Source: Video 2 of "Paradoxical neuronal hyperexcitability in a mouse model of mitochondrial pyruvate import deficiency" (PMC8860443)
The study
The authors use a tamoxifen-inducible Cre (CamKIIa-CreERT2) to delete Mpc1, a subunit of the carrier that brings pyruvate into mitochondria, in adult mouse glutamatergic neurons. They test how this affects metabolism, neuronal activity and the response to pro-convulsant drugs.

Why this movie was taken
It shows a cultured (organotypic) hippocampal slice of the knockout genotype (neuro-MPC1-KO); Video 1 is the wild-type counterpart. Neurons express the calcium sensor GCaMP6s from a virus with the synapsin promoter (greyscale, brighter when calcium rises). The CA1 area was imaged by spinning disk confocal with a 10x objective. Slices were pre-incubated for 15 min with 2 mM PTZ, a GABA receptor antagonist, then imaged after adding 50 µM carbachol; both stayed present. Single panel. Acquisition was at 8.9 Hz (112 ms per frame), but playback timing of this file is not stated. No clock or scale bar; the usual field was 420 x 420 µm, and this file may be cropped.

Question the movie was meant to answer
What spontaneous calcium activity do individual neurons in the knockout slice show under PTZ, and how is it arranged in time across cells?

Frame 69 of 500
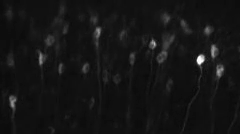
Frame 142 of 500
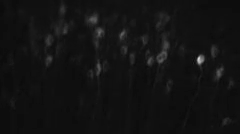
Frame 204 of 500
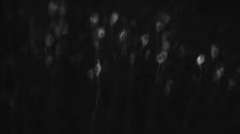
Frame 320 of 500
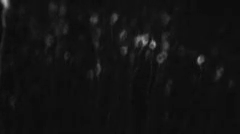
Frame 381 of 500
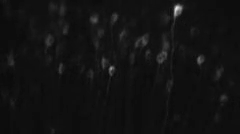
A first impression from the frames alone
One neuron with sustained high calcium loses calcium signal in every later population burst. Seen: this neuron is bright in the quiet frames 72, 100, 128, 171, 256, 327 and 398. It is clearly dimmer in the burst frames 86, 114, 157, 228, 285 and 427, although the neuropil around it brightens. The notes measured a loss of about 25-65% in all eight later bursts, with recovery within about ten frames. Added haze would raise its signal, and its outline does not move. Inference: it fires or holds calcium tonically, and each burst stops calcium entry. Candidates are depolarisation block, inhibition that survives PTZ (including GABA-B), or acid quenching of GCaMP. The dip is fast and reversible, which argues against a dying cell.

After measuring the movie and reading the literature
One neuron goes quiet during every population burst
In a drug-treated mouse brain slice where almost every neuron lights up together, one strongly active neuron instead lost calcium signal in all eight later bursts and recovered as each one ended; why it does so is untested.

What is missing comes first. Nothing here measures voltage, inhibition, pH or focus independently, and only one knockout slice is available. The cause of the effect is untested. A test for a wider class of such cells came out against it: of 7 of 126 regions that switch on late without joining a burst, only one dips and recovers at every later burst.

What is seen is that one neuron. When the first population burst sweeps the slice, it is not recruited (net signal 9 before, 5 at the peak). It switches on abruptly as the burst declines, filling soma and dendrite, and stays elevated to the end of the movie. In 8 of 8 later bursts its signal falls, by 18-48% raw and 26-60% after background correction, while surrounding haze rises. All eight recover. The outline does not move or blur, other bright cells stay flat or rise, and none of 500 time shifts gave as low a value; it is the only significant raw fall among 132 regions. Quiet-period fluctuation reaches -14%, so the smallest dip is only modestly beyond it.

The bursts match the columns of the paper's Fig. 3E knockout raster, so a movie frame is about 0.56 s. Dips take seconds, and decay at a rate like other cells' ordinary post-burst decline. A halt in calcium entry is enough; acid quenching is unnecessary.

I favour inhibition surviving PTZ, interrupting a carbachol-supported persistent state, at about 50%. Carbachol produces persistent firing in most mouse CA1 pyramidal cells and inhibition terminates CA1 plateaus. Depolarisation block is the main rival, at about 30%: no convincing rise precedes 7 of 8 falls, but one possible rise was detected, onset order scatters by several frames, and sampling could hide a brief rise.

The paper does not report this. Fig. 3D-I shows in-phase traces and rising onsets, which cannot score a dip; the supplements opened show no slice imaging.

Suppression during epileptiform events is known: 19% of human units around interictal discharges in the nearest paper, with related findings in checks. What remains new is narrow: one cell released into minutes-long activity as a burst ends, then interrupted by each later burst. The wild-type movie has no field-wide bursts, so no link to the missing carrier can be drawn.

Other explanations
1. Depolarisation block of a tonically firing cell, about 30%. FOR: knockout CA1 cells are hyperexcitable and the Fig. 5A example spike train shrinks at the top of the strongest ramp; switching between persistent firing and block in CA1 is a published title (Knauer & Yoshida 2019, seen only in a reference list). AGAINST: a prior calcium rise and maintained entry are expected and not convincingly seen; but 0.56 s sampling could hide a brief rise.
2. Loss of excitatory drive, potassium or afterhyperpolarisation effects, about 10%. AGAINST: the fall starts near burst onset, not after it.
3. Acid quenching, about 4%. AGAINST: recruited cells brighten; time course matches ordinary clearance. No pH control.
4. Focus, motion, gain or compression, about 4%. AGAINST: fixed centroid and width; neighbour (213,50) rises in later bursts; no common gain. A small focus shift is not fully excluded without a second fluorophore.
5. Haze-subtraction artefact: excluded for this cell, whose raw signal falls; it explains net-only dips elsewhere.
6. Dying cell, about 2%. AGAINST: all 8 dips reverse.

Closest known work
NEAREST: PMC3432232 (opened): human single units; 19% of local neurons show suppression of about 100-1300 ms with interictal discharges. Same: suppression-only cells in a population event. Differs: human, spikes, shorter.
PMC3799238 (opened): human hippocampal units; 18% decrease before and 40% after discharges.
PMC9012754 (opened): human slices; 2-4% of cells decrease in spontaneous population activity, none significantly in epileptic discharges.
PMC5955878 (opened): GCaMP6, stargazer absence seizures; about 80% of neurons reduce activity.
PMC11913739 (opened): reduced excitability near a seizure wavefront, in vivo.
PMC7072216 (opened): carbachol persistent firing in mouse CA1; no bursts.
PMC13192391 (opened): inhibition ends CA1 plateaus; no epileptiform bursts.
PMC12295800 (abstract only): pyramidal cells largely silent during interneuron firing, 4-AP.
LEFT AS NEW: one cell, in this preparation, switching on as a burst ends, staying elevated for minutes, and dipping in each later burst.

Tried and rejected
An anti-phase class: tested and not supported. Seven of 126 regions switch on late without recruitment; 6 meet a later burst while bright. Only (200,59) dips and recovers every time (8 of 8). (153,43) falls in 3 of 3 but recovers in 1; (143,58) falls in 1 of 1 without recovery; (213,49), (176,8) and (52,6) do not fall by 10%. (132,55) meets no later burst while bright.
Counting inverted cells from halo-subtracted traces: the shifted null gives as many.
Late-onset enrichment (28 of 196 rises in 90 burst-decline frames, 9 in 339 quiet frames): repeats of the same cell included, only suggestive.
Proximal-before-distal dendritic dimming, and dip before burst: too close to resolution and scatter.
Wild-type contrast as genotype evidence: no field-wide bursts there.
Playback at 112 ms per frame: rejected by the raster match.

